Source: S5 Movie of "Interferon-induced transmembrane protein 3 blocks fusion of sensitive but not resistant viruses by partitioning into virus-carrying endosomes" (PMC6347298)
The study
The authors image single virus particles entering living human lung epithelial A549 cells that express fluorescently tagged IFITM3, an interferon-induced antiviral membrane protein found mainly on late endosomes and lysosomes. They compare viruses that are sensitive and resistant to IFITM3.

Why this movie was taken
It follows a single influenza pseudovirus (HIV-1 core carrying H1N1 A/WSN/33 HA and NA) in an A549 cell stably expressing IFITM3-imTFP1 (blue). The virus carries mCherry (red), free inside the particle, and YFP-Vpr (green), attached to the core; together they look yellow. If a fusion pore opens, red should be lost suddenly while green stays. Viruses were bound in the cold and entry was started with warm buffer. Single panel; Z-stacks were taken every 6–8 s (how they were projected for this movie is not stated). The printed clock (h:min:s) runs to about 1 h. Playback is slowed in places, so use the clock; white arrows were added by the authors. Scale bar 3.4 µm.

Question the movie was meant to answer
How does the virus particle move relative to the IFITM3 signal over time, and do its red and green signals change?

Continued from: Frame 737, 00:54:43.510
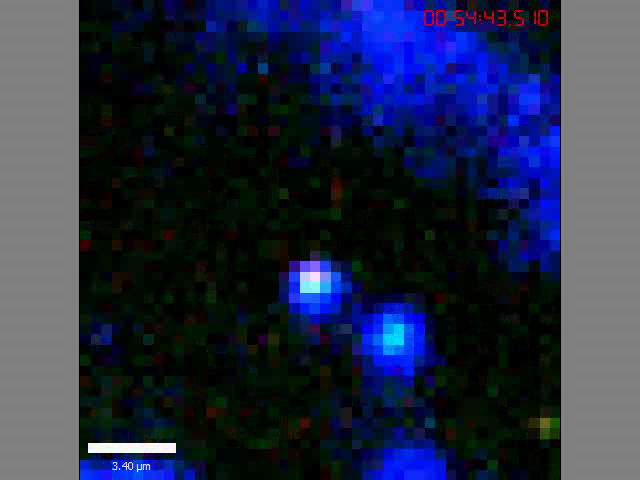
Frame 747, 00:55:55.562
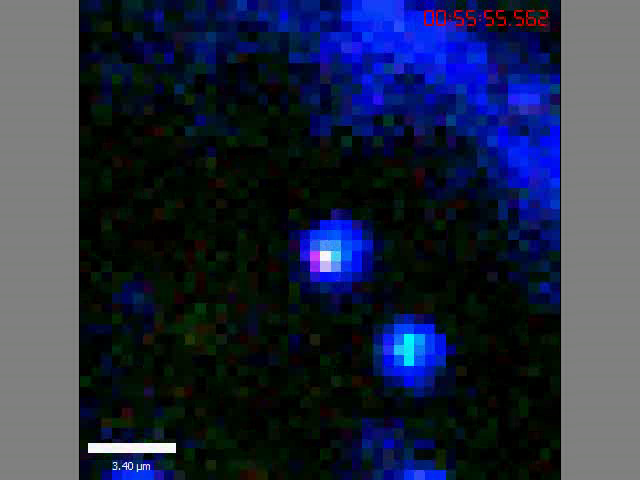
The virus stays enclosed in its IFITM3-bearing endosome, which shuttles to and from the neighbouring compartment without docking. The endosome runs about 1.6 µm in 12 s, widening the gap between centres from 3.7 to about 5 µm by 54:55. It returns almost as far by 55:13, leaving them about 3.4 µm apart, then retreats more slowly to nearly 5 µm. The neighbour moves much less, so the virus's own endosome is probably being pulled by motors that switch direction.

mCherry looks weaker at 54:55 but is a bright, compact spot again from 55:13, unlike content escaping through a pore. YFP-Vpr still overlaps it, although IFITM3 bleed-through makes its strength hard to judge, since the neighbour's similar signal also fluctuates. Nearly an hour after warming, the virus still appears unfused, which fits an IFITM3 block without proving it.

The faint possible pseudovirus is gone by 55:13, having moved out of view or out of depth, so its content release cannot be assessed.

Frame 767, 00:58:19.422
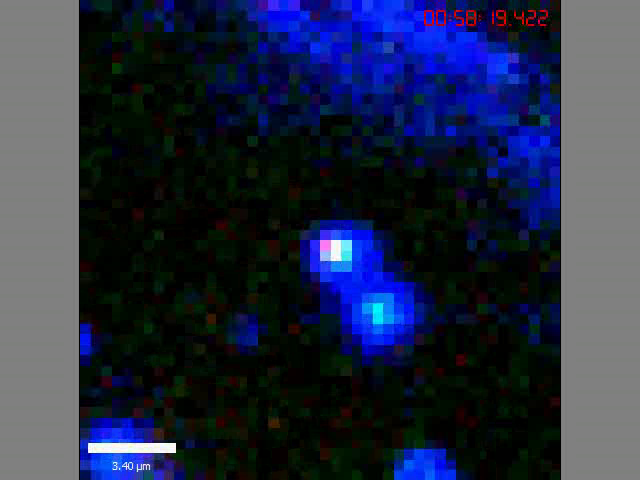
The virus's endosome meets the neighbouring IFITM3 compartment again and probably tethers to it, while the virus still appears unfused. This time the neighbour does most of the travelling, whereas earlier the virus's endosome did. It moves about 2 µm in the 30 s to 57:07, fast enough for motor transport, cutting the distance between centres from about 5 to 3 µm so that their IFITM3 margins touch. They part to about 4 µm by 57:37, then close again. By 58:19 IFITM3 signal joins the two bodies, but their centres remain about 3 µm apart, so docking or blurred overlap fits better than completed fusion; earlier contacts like this came undone.

mCherry stays bright and compact with YFP-Vpr, and none appears in the neighbour. It lies on the side facing the neighbour at 57:07 and on the opposite side at 57:37 and 58:19, so either the virus shifts within the endosome or the compartment moves between exposures. Nearly an hour of retained mCherry fits an IFITM3 block, but untriggered HA remains possible.

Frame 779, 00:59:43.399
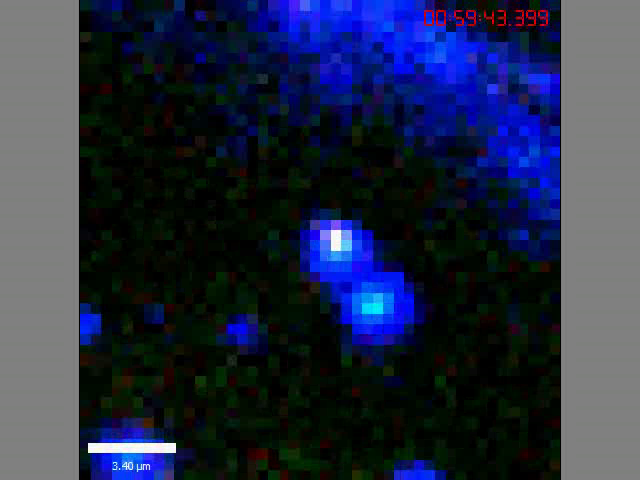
The virus's endosome and its neighbour remain loosely paired without fusing, and the virus still holds its contents nearly an hour after warming. Their centres are about 2.7 µm apart at 58:31, ease to about 3.5 µm by 59:01 as the IFITM3 signal between them thins, then close to about 2.8 µm by 59:43 with their margins joined. Both stay round and distinct, which fits reversible tethering opposed by weak motor pulls, and makes the contact at 58:19 another docking that did not become fusion.

mCherry lies at the endosome's far margin at 58:31, but from 58:49 it overlaps YFP-Vpr more fully and stays compact, so that offset was not release. The virus has therefore kept mCherry for about 53 minutes since clear IFITM3 overlap began, as expected if IFITM3 stalls fusion before a pore opens. One particle cannot exclude inactive HA.

An mCherry spot flickers at the edge of the dense IFITM3 region, perhaps another particle, but its fate is not visible.

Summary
Influenza HA normally fuses the viral and endosomal membranes when the endosome acidifies. A fusion pore would let mCherry escape while YFP-Vpr stays with the core. In earlier work on similar pseudoviruses, IFITM3 allowed lipid mixing but blocked content release, as if viruses were held at hemifusion [PMC3974867].

Here, the intact virus began beside a dense IFITM3-rich region (0:01), lay over its margin until 1:07, then left in runs of about 4 µm in 12 s. Weak IFITM3 signal travelled with it from about 1:19 and became strong and lasting at 6:43. The virus's endosome joined another IFITM3 compartment at 9:55 and had probably merged with it by about 11:07. It then shuttled by a few micrometres, ending only about 4 µm away at 59:43. A second merger, with a small compartment, probably occurred at 43:43. Two neighbouring compartments probably merged with each other at about 48:01. Other contacts of the virus's endosome came undone, including those at 14:01, 50:07–51:07 and 52:07, and a loose pairing remained at 59:43. Brief dimming of both viral signals, as at 8:19, 21:37 and 42:01, reversed. The virus apparently kept its contents for about 53 minutes after strong IFITM3 overlap began.

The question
The virus starts without IFITM3, carries weak IFITM3 signal from about 1:19 and strong signal from 6:43, and then remains within that signal or at its margin to 59:43. mCherry and YFP-Vpr fluctuate, but no sudden, lasting mCherry loss occurs while YFP-Vpr persists. mCherry is still compact at 27:25, 43:01, 47:43 and 59:43.

The movie answers the descriptive question clearly for this particle, with YFP-Vpr strength less certain late because of probable IFITM3 bleed-through. In the study's companion movie of a cell without added IFITM3, mCherry disappears within seconds and stays away while YFP-Vpr persists, so the reversible dips here do not look like pores. In its amphotericin B movie, mCherry is lost inside an IFITM3-bearing compartment, so such a loss can be seen there. The mechanism is answered only partly: retained mCherry fits an IFITM3 block, but untriggered HA is possible for this particle, and hemifusion or a pore too small for mCherry would be invisible. Counts of many particles, with and without IFITM3, and an IFITM3-resistant virus are needed.

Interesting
1. Some IFITM3 compartments probably merge, whereas most contacts reverse. The virus's endosome looks larger at 47:43 than at 43:01, supporting the 43:43 merger, and the pair that joined at 48:01 stayed one body. A preprint reports that IFITM3 hinders late endosome–late endosome fusion but favours fusion with lysosomes [PMC12478428], so the partners that merge could be lysosomes. Confidence is moderate that mergers occur and low for partner identity; overlap in depth is the main alternative. Label lysosomes and late endosomes separately, track content mixing, and compare IFITM3 with a mutant that cannot bind SNAREs.

2. YFP-Vpr repeatedly weakens while mCherry stays bright (27:25, 43:01), then recovers. It can be weak at 42:49, strong at 42:55, weak at 43:01 and strong at 43:07. Acidity inside the virus is unlikely to swing that fast, so depth or channel timing is the better explanation. Confidence is moderate. Image the channels simultaneously with a pH-insensitive core label, and add bafilomycin to exclude acid.

3. The virus often lies at the margin of the IFITM3 signal (12:07, 16:25, 47:43). It may be held at the limiting membrane, bound or hemifused, rather than free in the lumen. In electron tomography of IFITM3-arrested influenza virus, tight contact with the limiting membrane was the commonest intermediate [PMC13098200]. Confidence is low here because movement between exposures causes offsets. Test with fast simultaneous imaging or correlative electron microscopy, plus a viral lipid-mixing dye.

